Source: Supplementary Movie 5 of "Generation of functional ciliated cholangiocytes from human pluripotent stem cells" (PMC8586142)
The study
The authors differentiate human pluripotent stem cells into cholangiocytes, the epithelial cells that line bile ducts, grow them as flat monolayers or as hollow 3D cysts floating in liquid culture, and test how closely they behave like bile duct cells.

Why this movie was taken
It is one of the tests of calcium signalling. The cysts come from a human embryonic stem cell line carrying the calcium sensor GCaMP3 (green, brighter when calcium inside the cell rises). They were embedded in type 1 collagen gel just before the assay and exposed to the bile acid tauroursodeoxycholic acid (TUDCA). Several concentrations were used in the study; the one used here, and the moment of addition, are not stated. Single panel, green channel only, confocal microscope. The printed clock runs from 0:58 to 20:02 in the frames supplied, most likely minutes:seconds. No scale bar is visible.

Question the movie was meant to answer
Does the calcium signal in cholangiocyte cysts exposed to TUDCA change over time, and if so, in which cysts, where and when?

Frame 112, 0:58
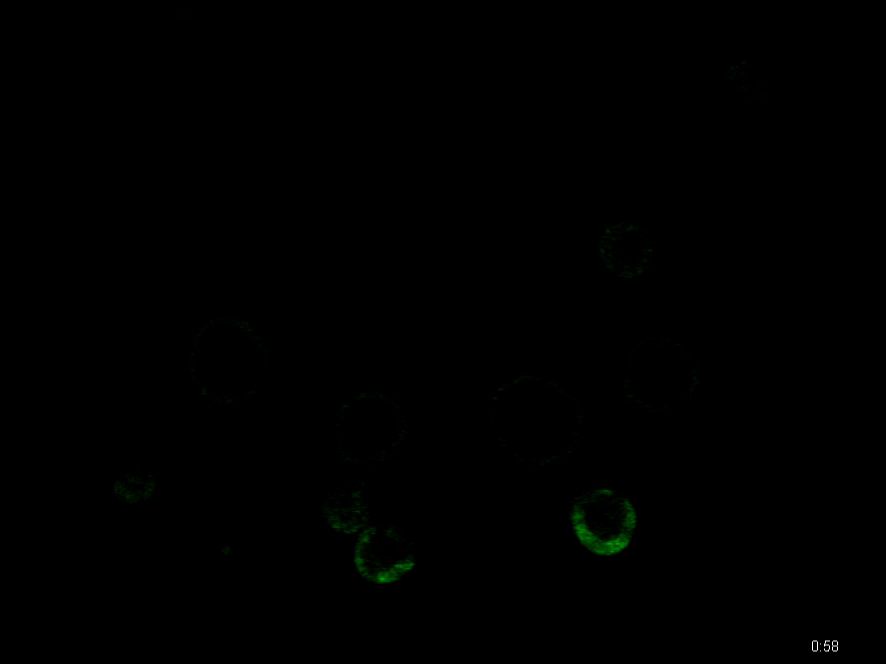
These hollow cysts are human bile duct epithelium in miniature: cholangiocytes form a wall around a fluid-filled lumen, which is dark because the sensor sits in the cells. In bile duct epithelium, TUDCA is known to trigger ATP release and raise calcium; ATP acts on P2Y receptors, and IP3 then releases calcium from the endoplasmic reticulum [PMC6321159]. Entry through the transporter ASBT or activation of TGR5 are other possible routes. If the apical side faces the lumen, as is usual in such cysts, TUDCA from the gel would meet the basal side first.

Calcium has just risen in the first cysts. For about half a minute every cyst is dim and steady. At about 0:34 GCaMP3 brightens low in the walls of two small cysts, and the rise climbs most of each wall within about 20 seconds. The upper partner in the touching pair follows from 0:44, also from below, and a small outlying cyst from 0:48. The upper small cyst shows only a weak focus low in its wall. The four large, thin-walled cysts do not change.

A sudden rise from a flat baseline, while neighbours stay constant, means raised calcium rather than more sensor or a thicker wall. TUDCA probably arrived just before, reaching lower walls first. The companion ATP recording has the same half-minute of quiet, so addition near 0:30 is likely, though not marked.

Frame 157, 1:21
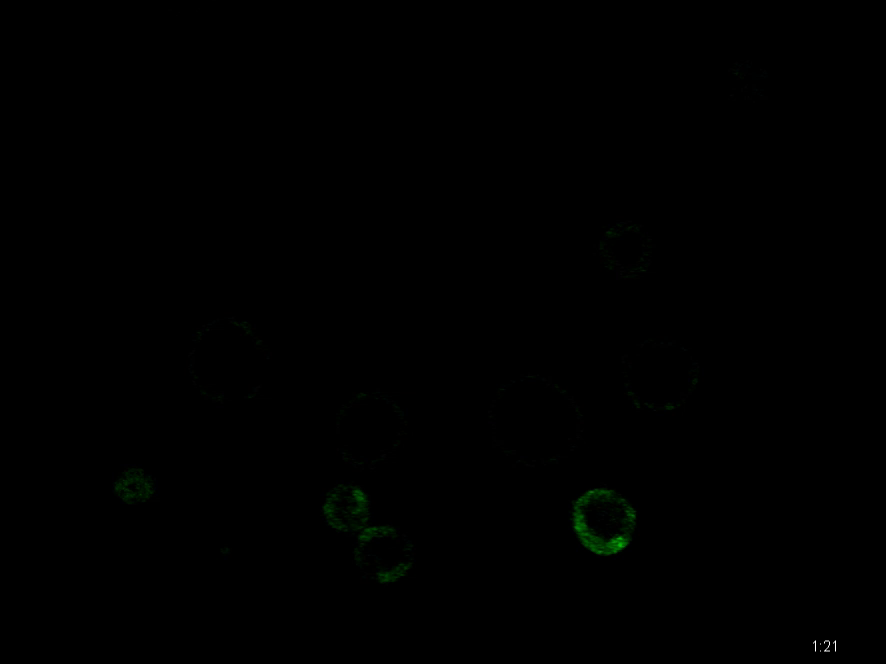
The calcium response is still spreading, and each cyst now follows its own course, even two that touch. In the touching pair, the lower cyst gradually loses GCaMP3 signal over about 20 seconds, most clearly along the side wall that was bright at 0:58. Its upper neighbour, which began to respond at 0:44, keeps brightening and more than doubles, with a patch on one side of its wall that persists to 1:21. Opposite changes within stable outlines argue against bleaching or a uniform focus shift. The lower cyst's first rise is therefore probably being cleared, as calcium is pumped back into the endoplasmic reticulum by SERCA and out of the cells.

The brightest cyst stays high, and its signal now reaches around the whole wall, with the strongest part still low down where the rise began. The small outlying cyst doubles. The upper small cyst's faint early response fades. Of the large cysts, only the one beside the upper small cyst joins in, with the first cells low in its wall lighting from about 1:10 to 1:20.

The response thus continues to move from the lower cysts toward the upper ones, which suits TUDCA spreading through the gel from that side. IP3-driven release would fit this timescale, but nothing here reports IP3.

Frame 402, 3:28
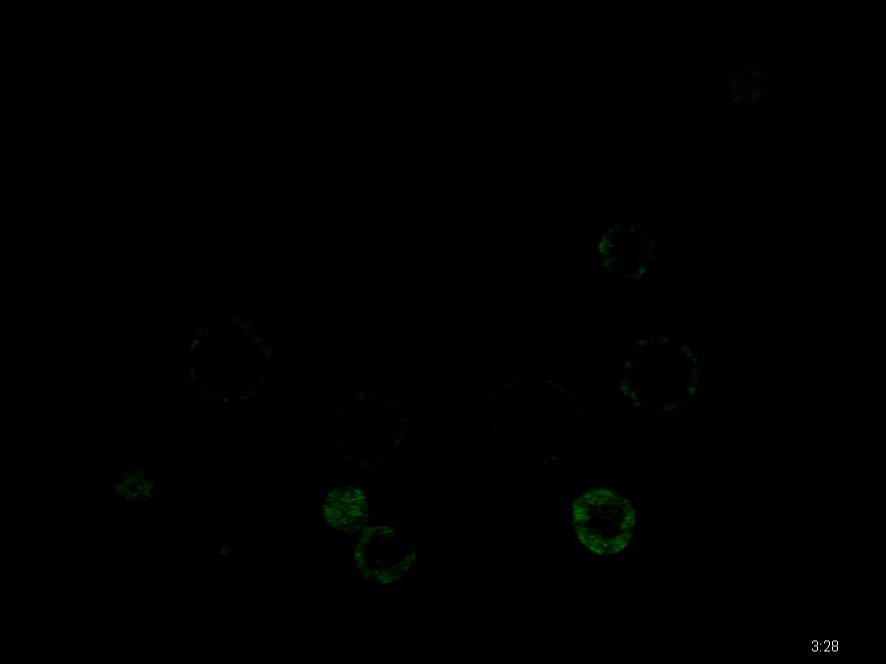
Calcium activity now includes the thin-walled cysts, where it appears as brief, scattered signals, probably from single cholangiocytes or small groups. In the large cyst nearest the upper small one, GCaMP3 spots low in the wall and on the outer side at 1:42 give way to spots around much of the ring by 2:25, and their pattern keeps changing. The large cyst on the opposite side joins at about 1:30, again with its lower wall first, then lights different segments in turn. The two large cysts between them add weaker spots from about 1:50. Such asynchrony fits local IP3-driven release and reuptake, with little wall-wide coordination; gap junctions or released ATP could still link neighbours.

The upper small cyst stays near its starting level until about 2:20, then brightens in patches, strongest along one side at 3:28. A small cyst still farther out follows at about 3:10. The brightest cyst loses its hotspot by about 2:25 but keeps signal around its wall. In the touching pair, the upper cyst becomes more uniformly bright while the lower fluctuates. The upper cyst's obscured lumen could partly reflect a shifted optical section.

Among the small cysts, those lowest in the field responded within a minute and the two uppermost minutes later. Position therefore seems to matter more than size, as expected if TUDCA spreads from the lower side, although cysts may also differ in sensitivity.

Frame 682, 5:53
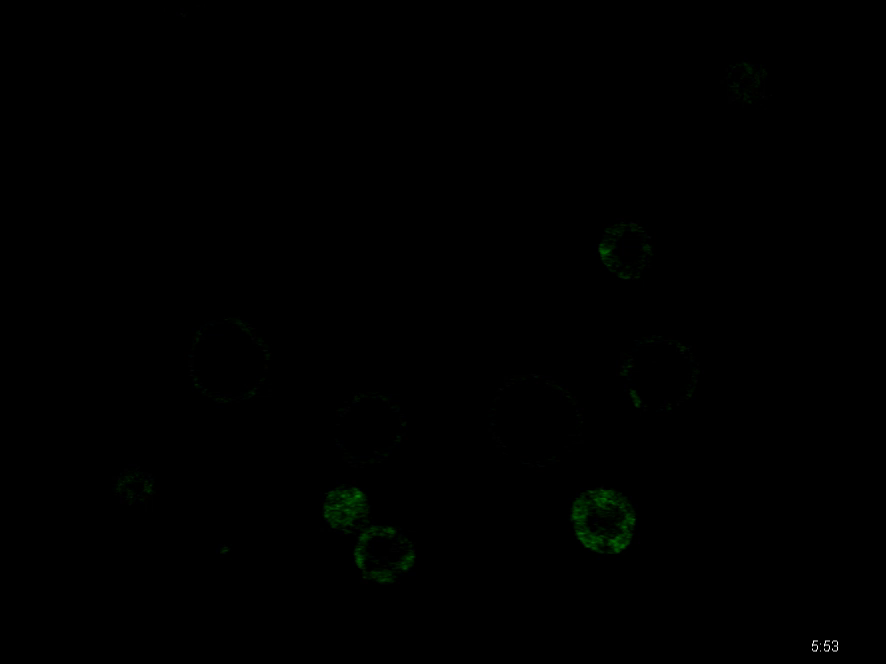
Calcium signalling now takes two forms: local, short-lived episodes in the thin-walled cysts and lasting rises in the small ones. In the central large cyst, a GCaMP3 signal at the top of the wall at 3:53 weakens by 4:18. Another appears at the bottom by 4:40, and the ring is almost quiet by 5:53. Its neighbour below the upper small cyst goes from scattered spots to a brighter outer side at 3:53, then to one conspicuous low segment at 5:53. Small groups of cholangiocytes are probably releasing and clearing calcium independently.

The upper small cyst dips at 3:53, then climbs further along the same side, ending somewhat above its 3:28 level and about four times its level at the start, so some cells there may be more excitable or continuously stimulated. The lower touching cyst also dips and recovers, which argues against bleaching. The brightest cyst stays high. Because it was dim before 0:34, this plateau is a sustained calcium elevation, probably kept up by calcium entry or repeated release, rather than abundant sensor or a thick wall. The small outlying cyst on the far side instead loses about half its signal, so the response is not equally durable in every cyst. A persistent stimulus such as TUDCA in the gel would fit the lasting rises, but no washout tests it.

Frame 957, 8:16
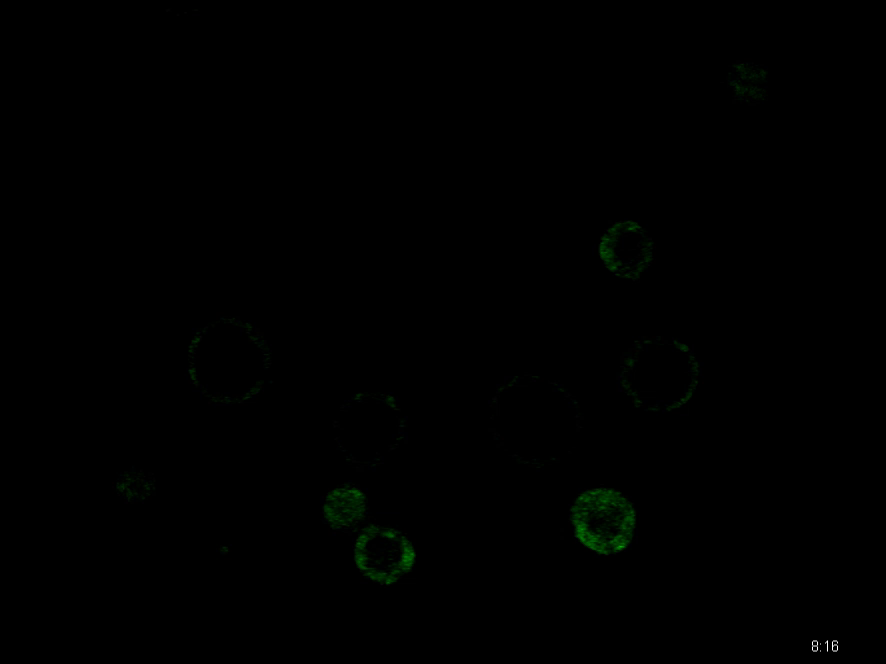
Cholangiocytes in the thin-walled cysts still fire brief, local calcium transients, and one arc now responds as a group. In the cyst just above the touching pair, GCaMP3 signal appears along the lower wall at about 6:08, peaks at 6:16 and is nearly gone by 6:30, so release and clearance together take about 20 seconds. Several neighbouring cells probably shared this rise, through gap junctions or locally released ATP. The central large cyst fires at the same moment: cells low in its wall, nearest the brightest cyst, light at 6:10, and others farther along the lower wall by 6:25 as the first fade, a short local relay. The lower touching cyst nearly doubles at 6:20, and the brightest cyst brightens slightly at 6:30. A diffusible signal in the gel could link them, but coincidence is equally possible.

By 8:16 the opposite, upper wall of that first cyst is active, so different cells take turns. The large cyst near the upper small one likewise shifts from its low segment to its outer side.

The small cysts change more slowly. The lower touching cyst falls back from its peak, then climbs again to a high, steady level. The upper small cyst rises by about two thirds while still favouring the same side, supporting a more excitable cell group there. These lasting rises suit a continuing stimulus, while the brief transients could also occur spontaneously.

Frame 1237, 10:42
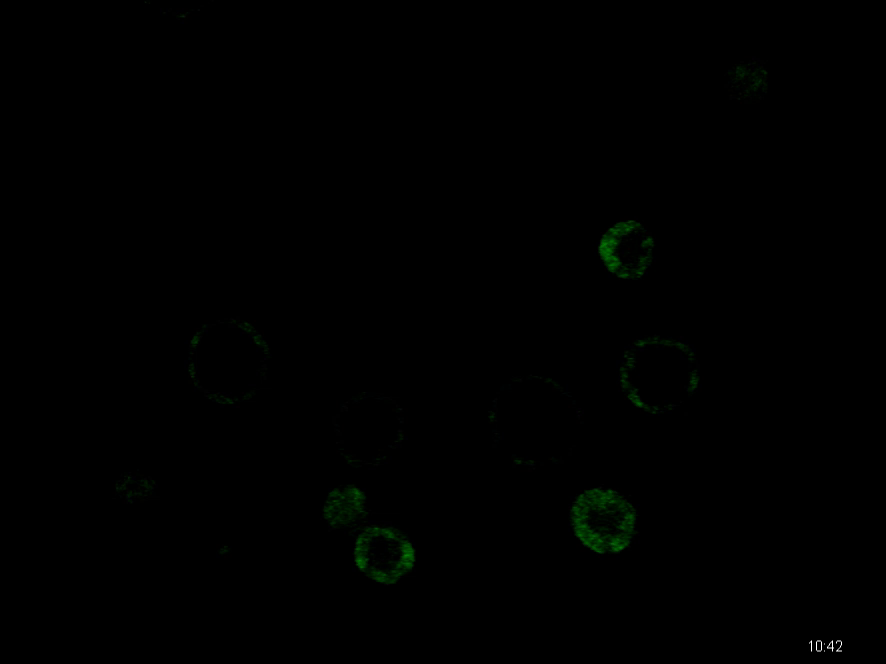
Calcium now travels as a wave through half of the large cyst beside the upper small one. Cholangiocytes on its outer and lower outer wall light together at about 8:18. The GCaMP3-bright zone then passes through the bottom by 8:23 and reaches the side facing the central cyst by 8:27, while the starting cells fade. Release probably passes from cell to cell through gap junctions or ATP, with clearance behind it. The central cyst lights briefly at its top at about 8:30.

Shorter arcs fire elsewhere. In the central cyst an arc along the lower wall starts at about 9:45, shifts sideways by 9:56 and has largely faded by 10:17; that wall was also active at 4:40 and 6:18. The cyst above the touching pair fires along its bottom from 9:56, peaks at 10:06 and is quiet by about 10:20. The large cyst near the upper small one returns to its lower side facing the central cyst at 9:29, switches to its outer side by 9:54, and is active low again by 10:42. Such returns fit calcium-induced closure of IP3 receptors, followed by recovery and store refilling.

The upper small cyst doubles its signal over this interval, strongest on its favoured side, while the brightest stays high. Calcium can open apical chloride channels in cholangiocytes, but no cyst visibly swells, so secretion is not shown.

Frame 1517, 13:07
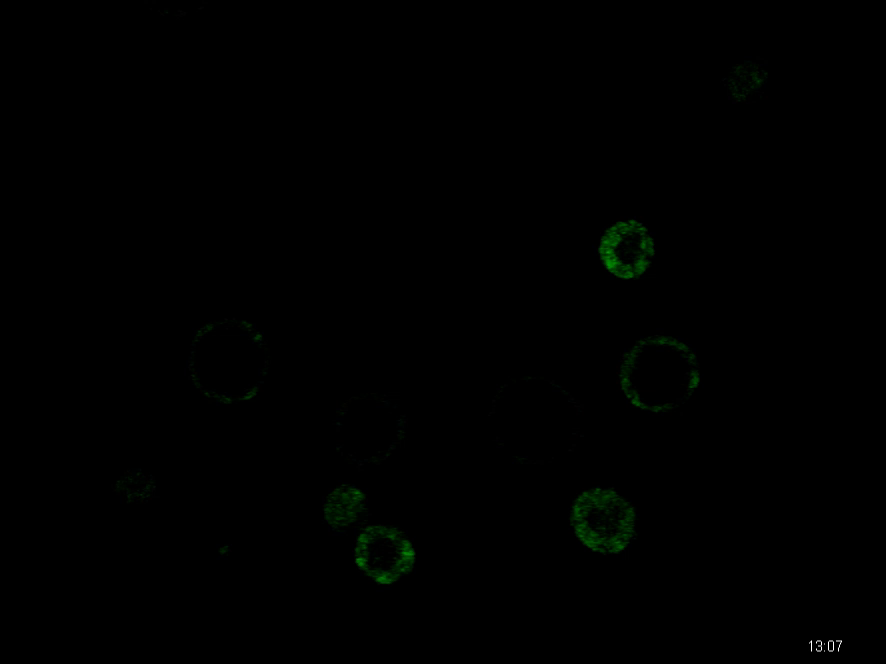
The cholangiocytes are still releasing and clearing calcium in small groups, but the active groups keep changing. In the central large cyst, which is almost quiet at 11:06, GCaMP3 marks the lower wall nearest the brightest cyst and a short stretch at the top at about 11:25. Activity then steps faintly around the ring: the bottom at 11:32, the far lower side at 11:45, and the upper far side from 11:52 to 12:00, before the ring is nearly silent from 12:42. This order suggests a weak relay through about half the wall in 30 seconds, although separate groups firing in sequence would look similar. It also weakens the earlier idea that this cyst favours its lower wall.

The upper small cyst surges by about half on its favoured side at 10:50 and loses that one-sided pattern by 11:29. It surges again at 13:05, starting on the usual side and extending around most of the wall within about 15 seconds. Excitable cells there perhaps recruit neighbours through gap junctions or released ATP. Each surge starts from a higher level than the last, so this cyst combines a slow climb with regenerative episodes. The large cyst beside it brightens to about 11:55, dims by 12:19 and recovers, so its stores can probably still support release. Some twelve minutes after the first response, activity persists, as a continuing stimulus would allow.

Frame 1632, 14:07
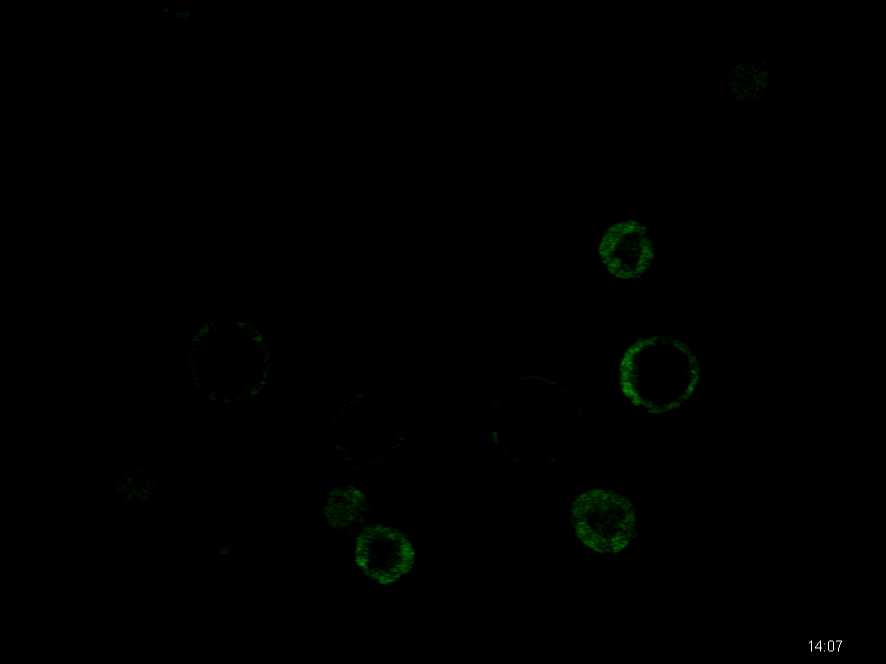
Calcium now spreads regeneratively through a whole arc of cholangiocytes in the large cyst beside the upper small one. Its wall facing the central cyst carries only patchy GCaMP3 signal through 13:57, including a small low focus around 13:38 to 13:46. At about 14:02 the middle of that wall lights first, and by 14:07 the bright zone has reached the lower side and climbed toward the top; the rest of the ring is slightly brighter. Spread in both directions within about 5 seconds fits regenerative release, in which calcium helps open more IP3 receptors, with gap junctions or released ATP recruiting neighbouring cells. Part of this arc also fired at 8:27, 9:29 and 10:42, supporting a recurrently excitable group, but this time the event starts there, whereas the earlier wave came from the outer side.

No other cyst rises in step: the upper small cyst weakens somewhat, and the touching pair loses its brighter patches. That argues for a trigger local to this cyst rather than a fresh stimulus reaching all of them. The central cyst shows only single-cell-sized signals, at the top at 13:17 and on the side away from the active cyst from 13:57, so spread between the two is not supported.

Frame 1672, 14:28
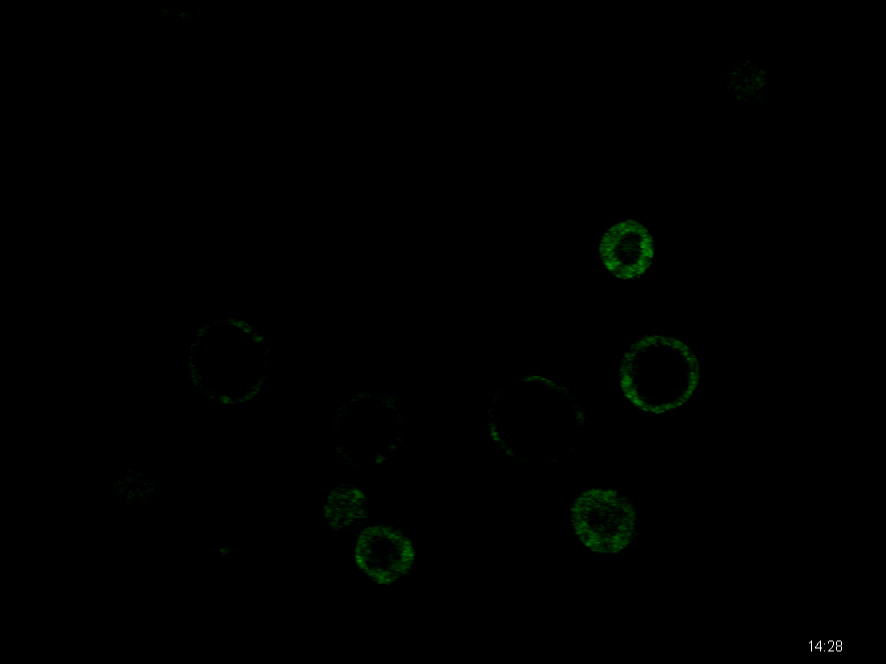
Calcium now travels as a wave through part of the central cyst's wall. Its near-silent cholangiocytes first light at about 14:11, on the side facing the neighbour whose arc fired by 14:07. GCaMP3 signal then extends both ways, toward the top and the outer side, by 14:17 to 14:20. By 14:28 the starting cells have dimmed while both ends of the arc remain lit. Each cell therefore probably releases calcium, passes the trigger on through gap junctions or ATP, and clears it within about 15 seconds.

This timing and position revise my last note: signalling between these cysts is now plausible, perhaps by ATP diffusing through the collagen. Against a single source, the opposite wall, where one cell has been active since 13:57, extends its own signal over the same seconds, so coincidence remains possible.

The neighbour's arc fades to a more even ring. The upper small cyst, on that neighbour's other side, brightens by more than a third from about 14:22, first on one side and along the wall facing it. ATP from the active cyst could have reached both, but the upper small cyst has surged before without such a partner. The brightest cyst and the touching pair change little, so this is a local exchange at most, not a field-wide response.

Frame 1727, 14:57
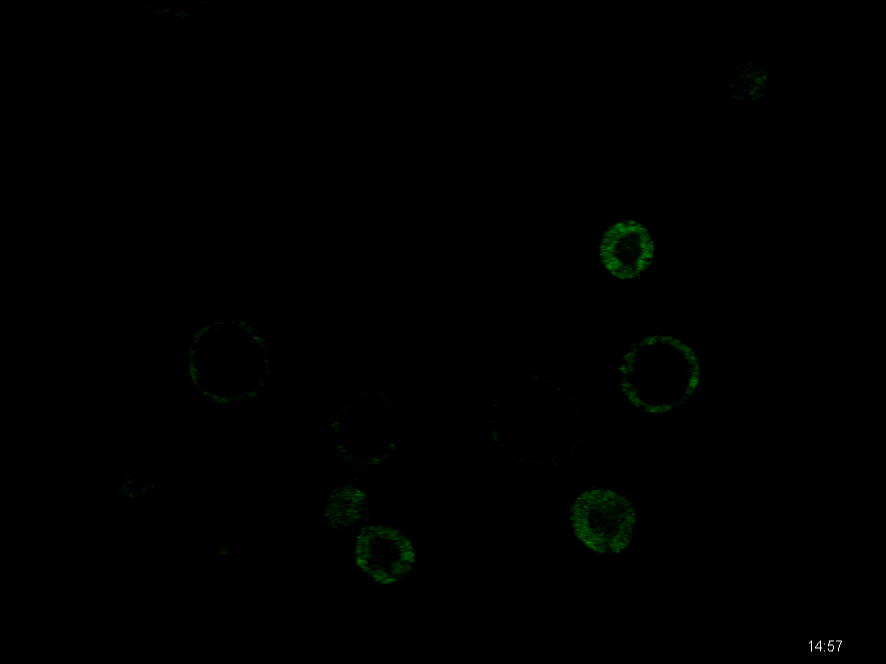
The central cyst's calcium wave has ended, and its cholangiocytes have returned almost to baseline. The GCaMP3-bright arc at the top is nearly gone by 14:32, and the outer side follows by 14:36, so clearance by SERCA and plasma-membrane pumps takes seconds. Only a few faint spots, on the outer side and along the bottom, appear before the ring is nearly quiet at 14:57. The wave did not complete the circle, perhaps because the trigger weakened with distance or because cells ahead were less excitable.

As the wave dies, the next cyst along, just above the touching pair, brightens at 14:36 on the wall facing the central cyst, then lower down, and that side fades by 14:51. This could be a second relay by ATP through the gel. However, a few of its lower cells were already active at 14:28, and without a scale bar the diffusion time cannot be checked.

The cyst beside the upper small one loses more signal from its inner wall than its outer side, suggesting its earlier event is also being cleared. Nothing here marks a common TUDCA response.

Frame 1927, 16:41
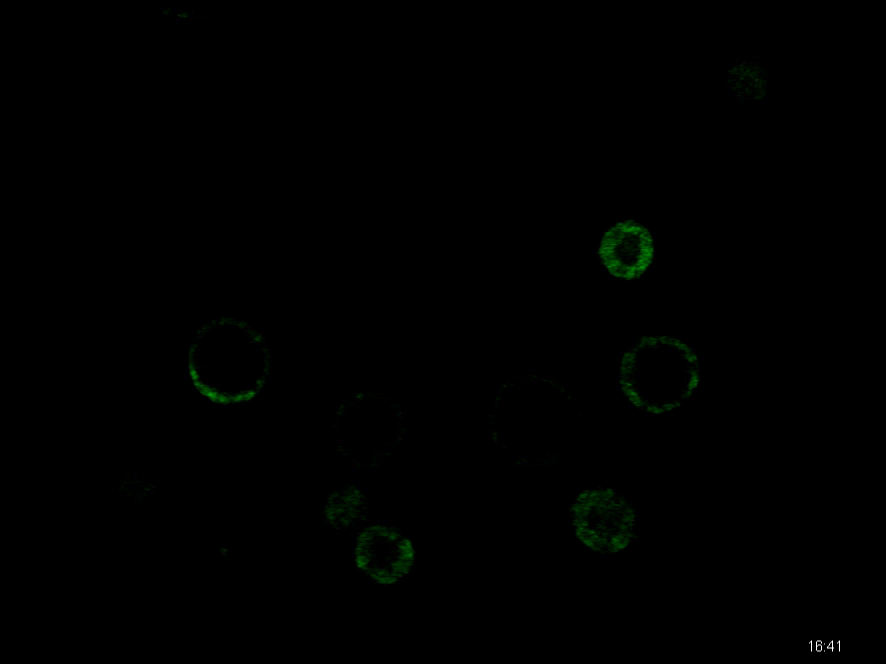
Calcium release now recruits a long arc of cholangiocytes in the large cyst farthest from the upper small one, whose wall had shown mainly patches. Its lower wall strengthens slightly at about 16:15. At 16:32 GCaMP3 brightens at the bottom, slightly toward the outer side, and by 16:41 the signal has extended both ways, up the outer side and across the bottom. Such build-up from one site fits regenerative release shared between neighbouring cells.

The cyst above the touching pair fires first: its bottom lights by 15:14, the signal extends toward the central cyst by 15:30, and it is nearly gone by 15:41. The bottom responds again, more weakly, at 16:05, consistent with only partial recovery of IP3 receptors or stores. The central cyst stays nearly silent apart from isolated cells, one of which, on its outer side, has stayed lit since 13:57. Its cells may be refractory after their wave, or ATP relay between cysts is weaker than I suggested.

The upper small cyst surges again from 15:37 to 15:51, by more than a third and around most of its wall, to its highest level so far, then settles only partly. The formerly brightest one weakens by about a quarter, although a shifted section could contribute. The lasting responses therefore diverge: the cyst that responded late is still gaining calcium while an early one declines.

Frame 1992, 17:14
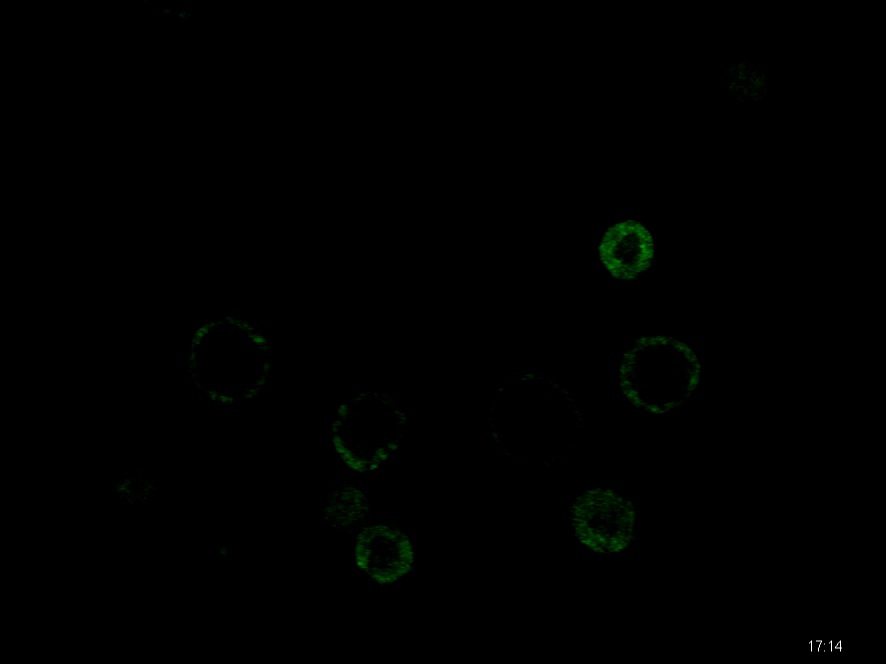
Calcium now moves on as a travelling wave in the large cyst farthest from the upper small one. Its bottom cholangiocytes are brightest at 16:41. GCaMP3 signal climbs the outer side by 16:51 and reaches the upper wall by 16:57 to 17:01 as the bottom fades, leaving scattered spots by 17:14. Release therefore probably passes from cell to cell, with clearance following behind. The wall facing the neighbouring cyst stays weak, so, as in the central cyst, the wave does not complete the circle.

As this wave dies, the cyst above the touching pair shows a few spots at 17:08, then a strong arc along its bottom and the side toward the far cyst by 17:14. ATP relay through the collagen is possible, but the same bottom cells fired at 15:14 and, weakly, at 16:05. Their own recurrent cycle explains the timing equally well, and the stronger response fits fuller recovery of IP3 receptors or stores. The remaining cysts change little, so no common TUDCA response appears.

